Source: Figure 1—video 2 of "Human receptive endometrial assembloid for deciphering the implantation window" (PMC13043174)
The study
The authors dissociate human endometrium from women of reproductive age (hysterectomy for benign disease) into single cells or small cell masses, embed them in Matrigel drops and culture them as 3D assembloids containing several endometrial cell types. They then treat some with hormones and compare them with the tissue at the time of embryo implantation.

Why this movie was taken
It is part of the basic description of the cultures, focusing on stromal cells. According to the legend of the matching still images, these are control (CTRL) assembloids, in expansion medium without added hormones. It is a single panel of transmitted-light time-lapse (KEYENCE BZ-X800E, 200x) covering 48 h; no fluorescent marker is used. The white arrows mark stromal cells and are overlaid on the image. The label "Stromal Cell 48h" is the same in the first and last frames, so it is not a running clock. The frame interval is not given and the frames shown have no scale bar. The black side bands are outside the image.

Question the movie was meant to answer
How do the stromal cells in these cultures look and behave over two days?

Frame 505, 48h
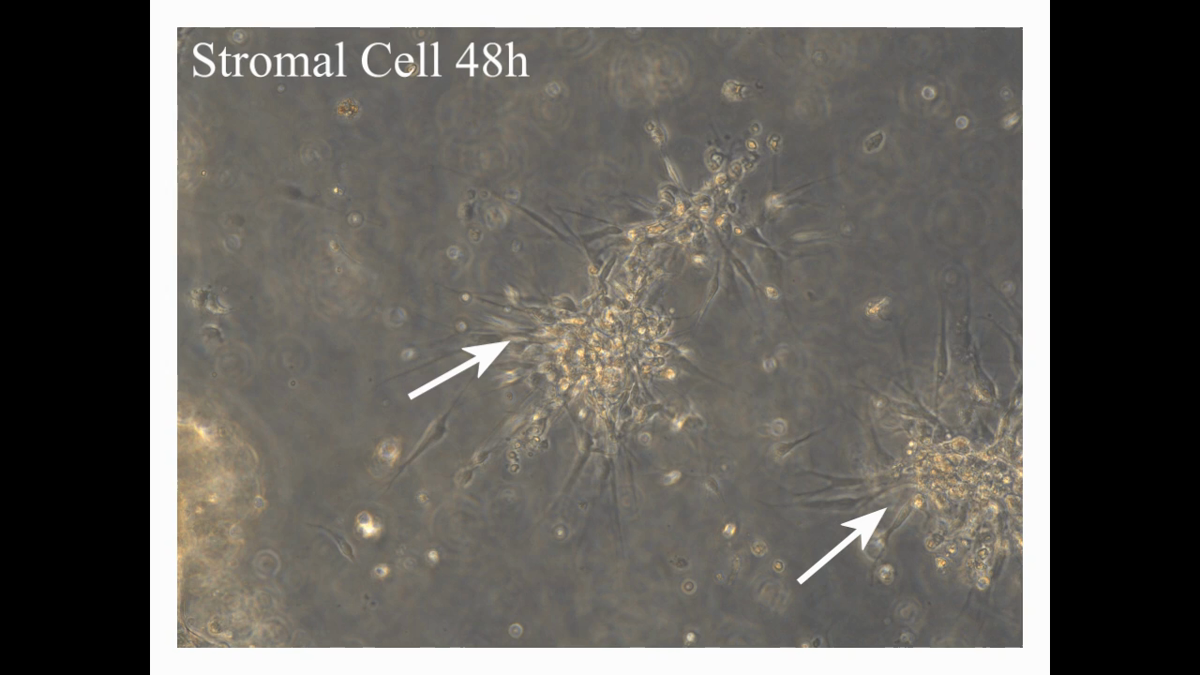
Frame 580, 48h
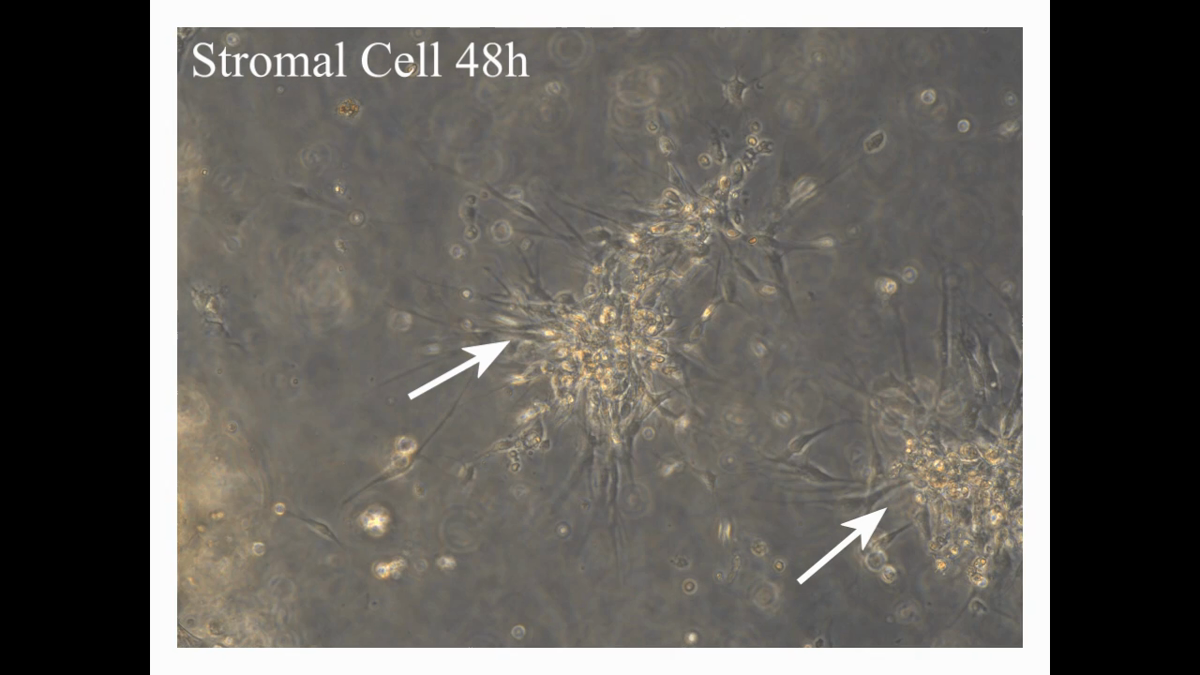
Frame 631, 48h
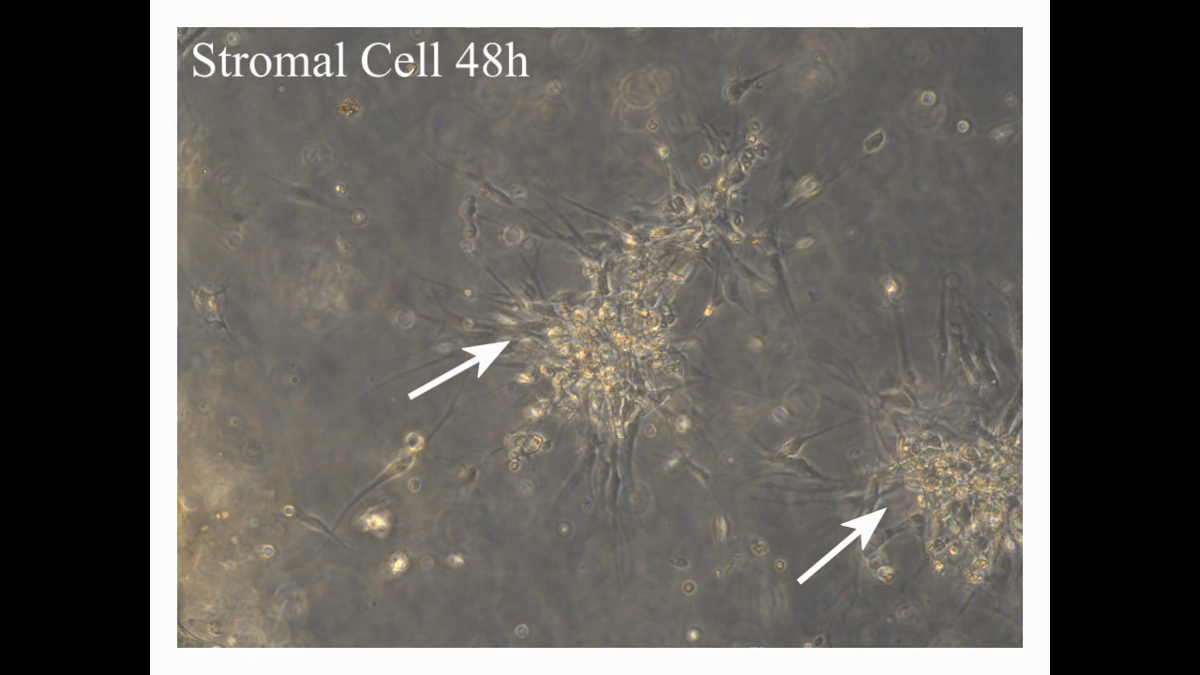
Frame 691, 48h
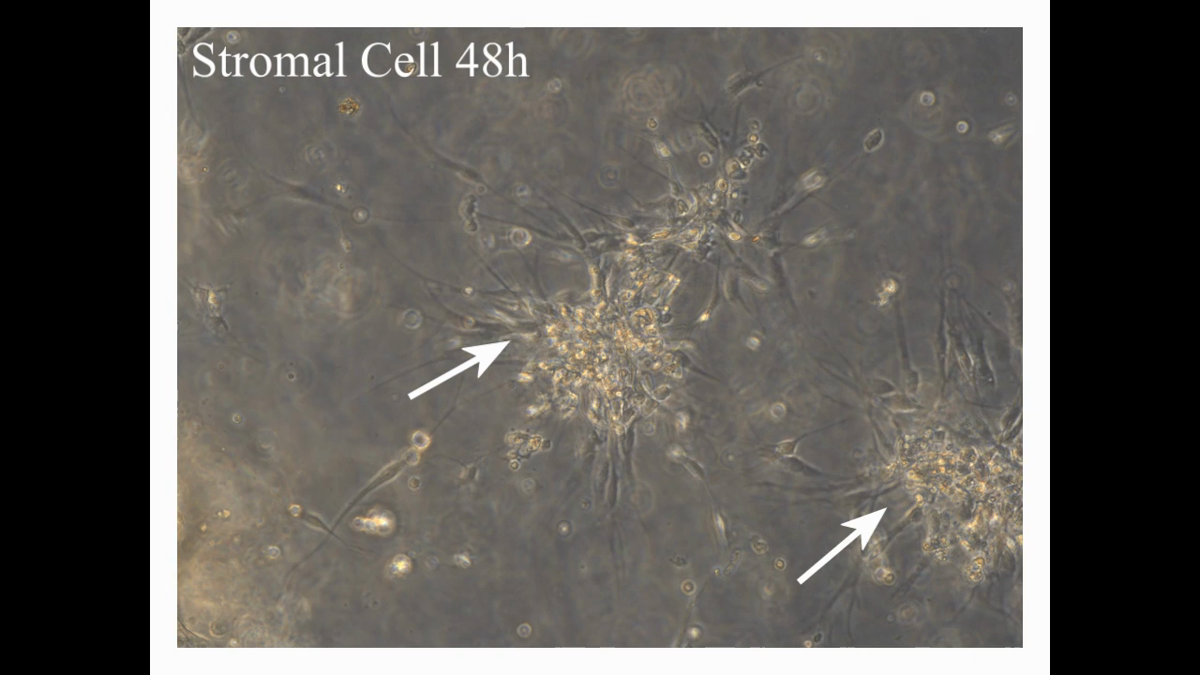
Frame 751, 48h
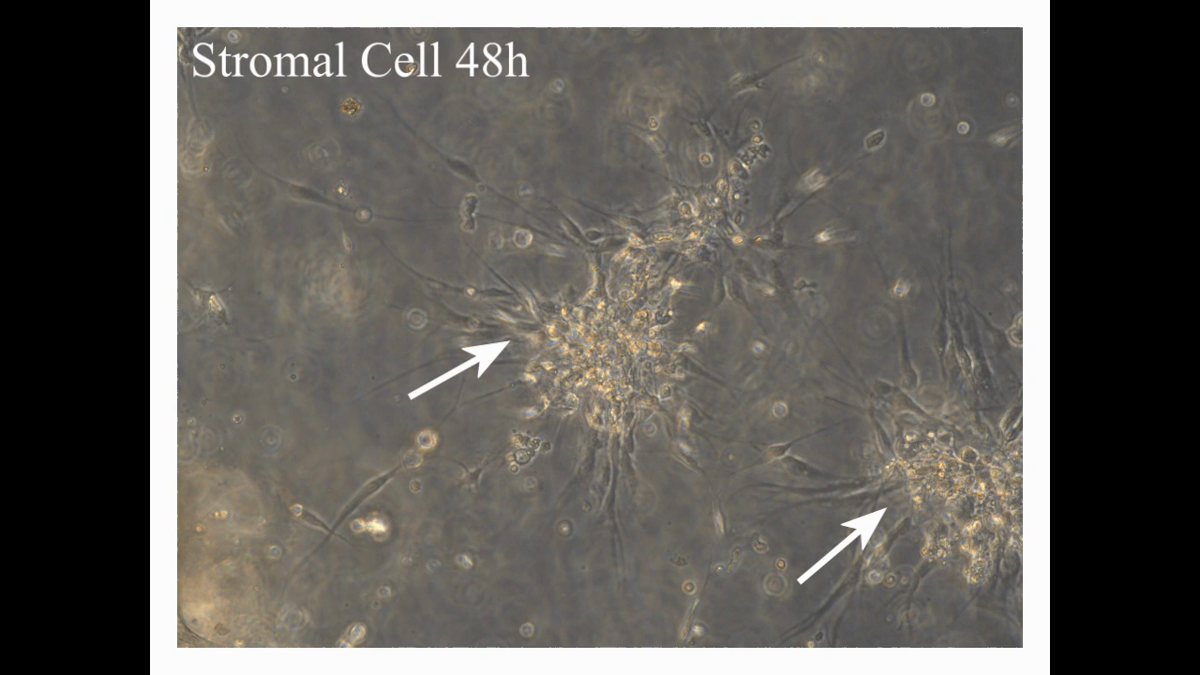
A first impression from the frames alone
Unspread cells move toward the central cluster almost as a block, including those far from it. Frames: after about frame 522, several round cells at different distances shift toward the central cluster by similar amounts, judged by eye. Those beside the left-edge body move at least as far as the large round cell halfway across. The small clump at the cluster's edge hardly follows, so the gap between it and the large round cell closes. Meanwhile spindles move outward through the same gel. Established knowledge: in a simple elastic gel, displacement around a contracting source should fall with distance. Inference: compression may be concentrated at the cluster rim while the outer gel slides as a sheet, or force may travel far along aligned matrix. Basement-membrane gel is not strongly fibrous, so the stroma may have deposited its own matrix. Push from the left-edge body is a weaker explanation, because its visible enlargement mostly came earlier. This extends the convergence already noted.

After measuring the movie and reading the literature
Some round cells shift together; cause unresolved
Five tracked round cells in the gel shift about the same way over several hours, but neighbours do not, most do not aim at the stromal cluster, and the movie cannot say whether they were pulled, pushed or carried by sliding gel.

The movie shows stromal clusters sending spindle cells into Matrigel beside a gland-like body at the left edge. The first reader saw scattered round cells move toward the central cluster almost as a block and proposed that the cluster drags a sheet of gel.

The shared shift is real for some cells. Between frames 495 and 753 two cells at the body's margin, the large round cell and a lower round cell move 33-39 px right, and a fainter one 22 px, against 3 px for static specks. Two of them about 170 px apart keep their spacing within about 6 px. It is not the whole gel: 7 of 12 hand-chosen objects there move under 7 px after frame 553, and 15 of 34 automatically found objects move under 8 px. About a third of the shift falls in one image step, 525 to 541, where display rhythm and brightness or focus change; missing images are likely but inferred.

'Toward the cluster' holds only loosely. Most moving western objects have some inward component (21 of 26), but 4 of the 5 named cells miss the cluster by 39-60 degrees, and 7 of 26 unselected ones point within 30 degrees. Inward shift is unrelated to distance.

I then favoured a push by the left body. The five cells fit it to 6 degrees, and its blurred edge advances by nearly 50 px from frame 525 to 693, so enlargement was not only early. Two tests went against it. Among unselected objects it beats the cluster in 13 of 26, no better than chance, and a single rightward direction fits the northern ones far better. In video 1, two growing glands move their walls several px but matter 20-50 px further out hardly at all. Step-by-step agreement with the edge is also weak.

What remains is a loose rightward shift of unknown cause with strong local differences. One local pull is visible: the upper margin cell sits at the end of a spindle process, and its distance to that nucleus falls from 56 to 20 px as they approach each other. That is 1 of 5 cells; for three others no tether is seen, and shared fluctuations argue against wholly separate pulls.

The paper describes only a fibrous stromal network. Uneven matrix displacement near stromal spheroids is known in collagen. Beads, z-stacks, myosin inhibition and cutting are needed to name the cause.

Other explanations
1. Push by the left-edge body (gland-like by shape). About 25%. For: the 5 hand-chosen movers fit motion away from it to 6 degrees on average, 10 at most, against 45 for the cluster; its filtered blurred edge at y 490-540 goes from 256 (frame 525) to 304 (693), then to 222 (873). Against: the source point was chosen by eye and the five were chosen for moving; adding I and H raises the error to 15 degrees, with I 51 degrees off and 1 degree from the cluster (495-753). In unselected objects push beats cluster in only 13 of 26 (495-753) or 21 of 33 (553-723). Edge-cell step correlations are 0.08-0.20. The edge depends on threshold and row: at y 540-600 it hardly withdraws before 903. F does not recoil, and D is uncorrelated with A and B (-0.13, -0.29). In video 1, glands push almost nothing beyond about 20-50 px from the wall.

2. Cluster contraction dragging an outer gel sheet (first reader). About 12%. For: 21 of 26 have an inward component; D, J and K aim at it; the D-M gap closes. Against: 4 of 5 named movers miss by 39-60 degrees; O, M and N near it move 3-7 px.

3. Pure gel slide or relaxation after handling at the 541 break. About 12%. For: jump there; medium changed every other day. Against: the shift continues for several images; very unequal sizes.

4. Stage drift. About 2%: statics move 3 px.

5. Crawling of single cells: not excluded.

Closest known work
Nearest opened: PMC7854660, label-free tracking around spheroids with adipose stromal cells: collagen contracts toward the spheroid, unevenly in space, over 24 h. Same: uneven matrix displacement near an invading stromal mass. Differs: collagen, 3D, and directed to the spheroid; here Matrigel, 2D view, direction mostly not to the cluster. What is left as new is only the descriptive case: partly shared shifts of round cells in an endometrial Matrigel culture.
PMC7892880 (opened): endometrial stromal spheroids on Matrigel or collagen I; spreading and directional remodelling, the latter attributed mainly to proteolysis. Same cells and gel type; no tracking of neighbouring cells in the passages read.
PMC3316584 (abstract only): beads around single invading cells give 3D matrix strain energy.
PMC7612859 (abstract only): Matrigel predominantly linear, collagen nonlinear and plastic.
PMC9424768 (abstract only): distant traction signalling of smooth muscle cells on Matrigel with added collagen I.
Search on organoid swelling displacing matrix: no direct match.

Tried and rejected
Push from the left body was my first favoured account. Tests with unselected objects and with two glands in video 1 went against it, so it was lowered from 60% to 25%. Block-wise phase correlation was spoilt by the image border. Tracks of DD and W were poor (minimum match 0.53, 0.48); B and C before frame 495 are doubtful; E is a rotating lump and may be mis-tracked; some automatic tracks in a check are probably wrong (for example moves of 28-35 px by isolated objects). The unfiltered body edge could follow the cells themselves, so it was repeated after a 42 px median filter. The recoil window 753-873 gave no useful direction (errors 101 push, 142 cluster, 64 uniform in the south). One script failed and was rerun.

